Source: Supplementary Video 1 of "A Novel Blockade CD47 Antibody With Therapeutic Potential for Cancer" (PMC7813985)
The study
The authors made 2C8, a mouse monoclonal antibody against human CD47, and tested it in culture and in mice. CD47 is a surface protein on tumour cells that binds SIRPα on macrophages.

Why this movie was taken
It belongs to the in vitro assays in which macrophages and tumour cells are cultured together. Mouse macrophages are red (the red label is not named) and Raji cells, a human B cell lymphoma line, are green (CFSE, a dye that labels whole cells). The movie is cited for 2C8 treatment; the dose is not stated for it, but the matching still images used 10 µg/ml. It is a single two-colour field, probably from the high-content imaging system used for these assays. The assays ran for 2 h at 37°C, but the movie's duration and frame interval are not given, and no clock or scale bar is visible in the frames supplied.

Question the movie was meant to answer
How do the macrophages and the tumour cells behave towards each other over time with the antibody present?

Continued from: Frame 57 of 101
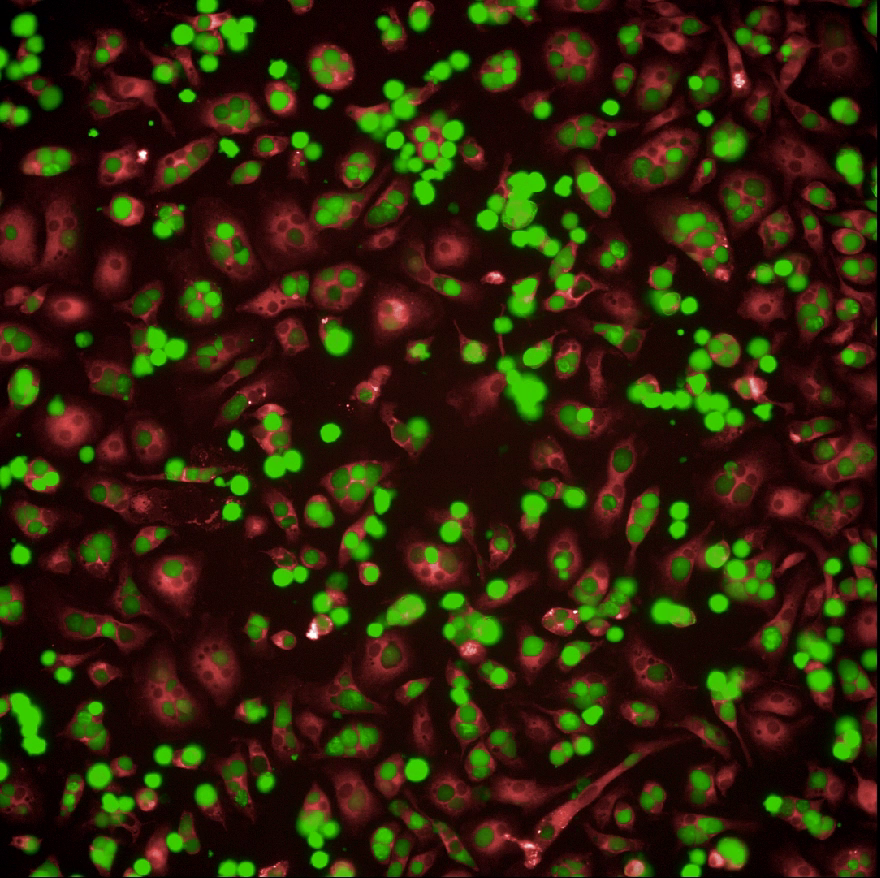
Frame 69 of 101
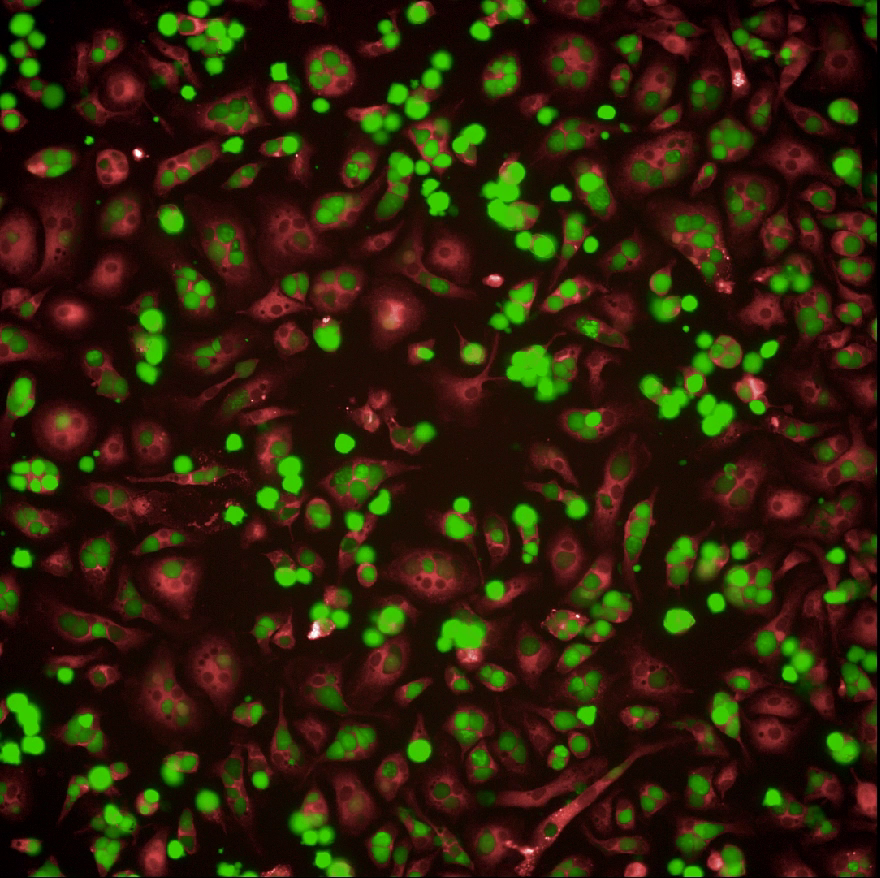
Processing of enclosed prey is now the most visible change, although capture continues. In the broad macrophage below centre, the newest and brightest Raji cell loses about a third of its CFSE, though it stays brighter than the older compartments beside it. In the macrophage lying diagonally above the central gap, a smooth prey signal becomes granular and then fainter. Acidification explains dimming, but graininess suggests the Raji cell is condensing or fragmenting, perhaps as it dies and phagosomal hydrolases act.

Near the upper centre, the Raji rosette loosens. An elongated macrophage beside it, which held dim prey, now carries a row with a brighter cell at the near end, consistent with another serial meal, though closure there is uncertain.

The branched macrophage keeps its arms but loses the Raji clump, which late in the interval shifts to a neighbouring macrophage. That contact was reversible and unproductive, so my suggestion of attempted engulfment weakens. Its adhesion probably never matured into a cup; the neighbour may have pulled the clump away, or it simply drifted. Many Raji cells remain outside.

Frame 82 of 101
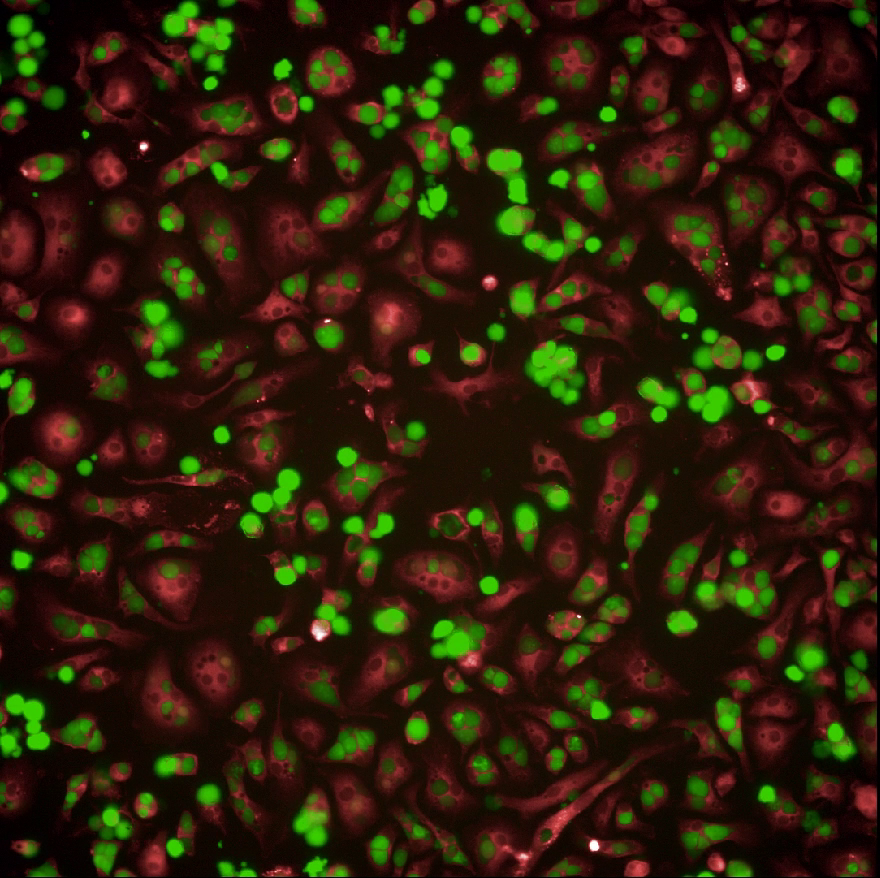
The macrophages continue to process enclosed prey, and two Raji cells in separate macrophages lose about half their CFSE within one frame, then fade below a third over the next few. One lies just below the central gap, where an angular rim of macrophage cytoplasm is left around a dim compartment; the other is near the top in the upper left. Both drop at the same step, between frames 70 and 71, while free Raji cells stay bright, so the illumination did not change; the shared timing is probably coincidence. A few other enclosed cells dropped this abruptly earlier, so it is a recurring variant of the usual gradual fading. Such step-like loss suggests the Raji membrane ruptured and released dyed contents, although sudden acidification after phagosome closure is also possible.

At the left edge, a macrophage that had four bright Raji cells separated by its cytoplasm now holds them dimmer within its outline, supporting multiple uptake. The granular prey in the diagonal macrophage becomes smooth again, which weakens my suggestion of fragmentation.

The branched macrophage retracts its arm beside the Raji clump, while the neighbour's label shows among the clump's cells. These remain bright, so engagement, not completed engulfment, is the safer reading. Many Raji cells remain outside.

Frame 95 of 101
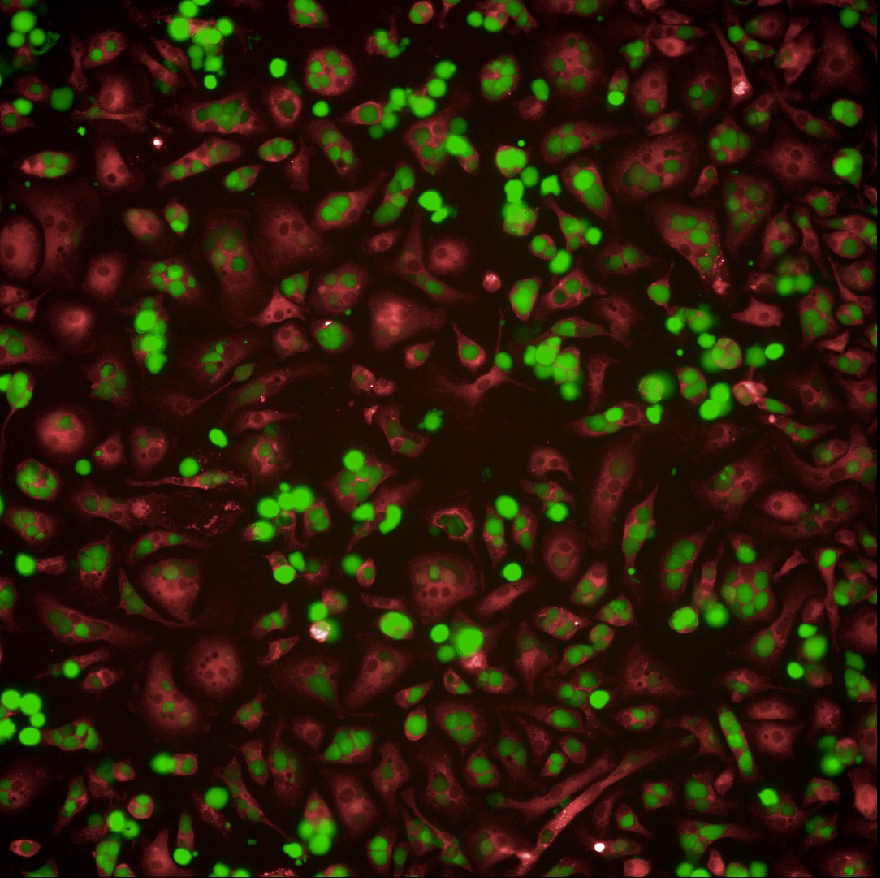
The macrophages are still processing new prey late in the movie. Two small ones beside the central gap had each kept a bright Raji cell for much of the movie; from about frames 83–86 its CFSE falls while the prey stays within the outline, and both macrophages become elongated. This fits phagosome closure and acidification after a long hold, with the cortex relaxing and the cell respreading. Binding and ingestion can evidently be far apart in time.

The branched macrophage has a bright Raji cell at the tip of its long arm. The arm shortens, and the Raji cell moves about two cell diameters down to the macrophage's body while a thin strand remains beyond it. This looks like prey being reeled in rather than drifting, but there is no cup yet. The Raji clump next to it loosens into more distinct cells, most still bright, so disaggregation need not mean uptake.

Below the gap, the abruptly darkened compartment stays dim inside its macrophage rim, making that loss a lasting change. Nearby, a Raji cell separates from a macrophage holding dim prey, and from about frame 91 knobs form on its surface. Some contacts still fail, and this free cell may be starting to bleb.

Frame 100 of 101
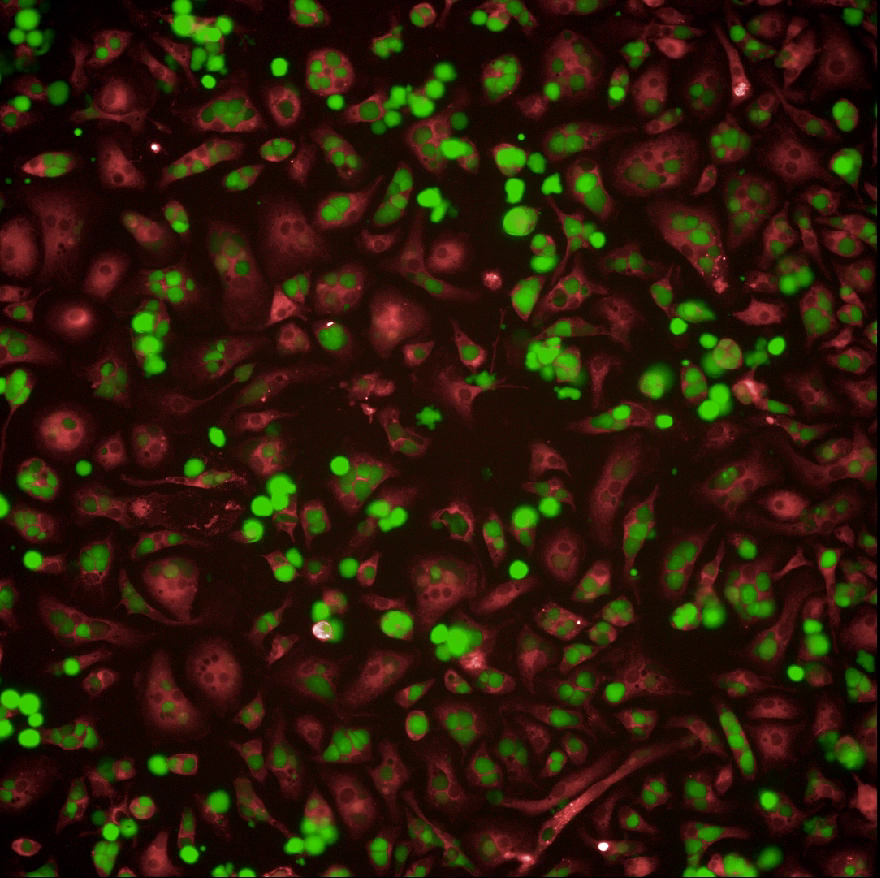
More Raji cells are changing shape outside the macrophages, so engulfment is not their only visible fate. The one brought to the branched macrophage's body stays round at first, then within about three frames becomes flattened and lobed without a closed cup. A Raji cell at the lower edge of the nearby clump also breaks up into lobes, and the free one left of the gap grows more knobbly. This fits membrane blebbing, perhaps early death. Some CD47 antibodies kill leukaemia cells directly in other work (PMC5945676), but in B lymphoblasts anti-CD47 had no effect on viability unless macrophages were present (PMC5617392). Macrophage pulling, nibbling or damage unrelated to antibody could also explain it; lobed Raji cells are common too in the study's other movie, where little engulfment is seen. The arm contact now looks less like the start of ordinary engulfment.

Elsewhere the macrophages mostly retain their prey. Near the top edge, a Raji cell held at a small macrophage swings round to touch a broad neighbour already full of dim prey, but it stays bright and outside. Many bright Raji cells remain outside, so clearance is incomplete, and 2C8's share cannot be read from this movie alone.

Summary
Macrophages engulf Raji cells when "eat" signals at a contact, such as Fc receptor engagement, outweigh CD47–SIRPα restraint, which 2C8 is meant to block. Times are frame numbers, because the interval is unknown. At frame 1 the macrophages are mostly empty and Raji cells are sparse. Sedimentation crowds the field with prey until about frames 14–20 and then largely stops. CFSE begins to fade in enclosed prey by about frames 11–13, probably through phagosome acidification, and some prey turns mottled by frame 21, while free neighbours stay bright. Macrophages go on capturing cells throughout; one reaches out and draws in a free Raji cell by frame 57. By frame 69 many hold several dim Raji cells separated by cytoplasm. Bright Raji cells fall from about 400 near frame 19 to about 100 at frame 100, while dim ones rise from about 45 to about 160. These are approximate counts, because cells overlap and clump. Bright clumps persist outside, so clearance is extensive but incomplete.

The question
With 2C8 present, macrophages contact, enclose and retain Raji cells, often several each, while the Raji cells mainly settle, clump and are taken up. The movie answers the behavioural question clearly at the population level: compare frames 1, 16, 38, 69 and 100. Single events are less certain, because a flat view cannot prove closure, but sustained cytoplasmic borders and selective CFSE fading favour internalisation. Some contacts fail or reverse, notably at the branched macrophage near the central gap (frames 38–100). The study's other movie is a useful contrast. Raji cells settle and clump there too, but most macrophages stay visibly empty, and the bright CFSE area falls by only about a fifth from its peak, against nearly four-fifths here. It is probably the control, but its treatment is not labelled, so this supports a 2C8 effect without proving it. Neither movie separates blockade from Fc signalling; in other B-cell lines anti-CD47 uptake needed the antibody's Fc part (PMC5617392).

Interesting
First, an empty-looking macrophage at frame 100 has not always refused prey. Near the left edge, broad macrophages took in Raji cells (by frames 26 and 36, for example) whose CFSE then faded almost to nothing, while two beside them never showed prey. Fading is fairly certain; whether it means digestion or only acid is not, and why two did not feed is unknown. Tracking contacts and uptake per macrophage, with SIRPα and Fc receptor staining, would help.

Second, two enclosed Raji cells in separate macrophages darken abruptly between frames 70 and 71, and the one below the gap stays dim at frame 95; a few others do the same earlier, near frames 47 and 52. Membrane rupture or sudden acidification could do this; confidence is high for the event, low for the mechanism. A pH-insensitive prey protein label, a pH sensor and bafilomycin would separate them.

Third, some Raji cells outside macrophages become lobed, clearly from about frame 91. Direct antibody-induced death, macrophage nibbling or unrelated damage could explain it. Lobed Raji cells are also common in the other movie, which favours a cause that does not depend on engulfment, and argues against 2C8 as the cause if that movie is the control; confidence is low. Annexin V imaging of Raji cells with 2C8, its Fab or isotype control, with and without macrophages, would test it.

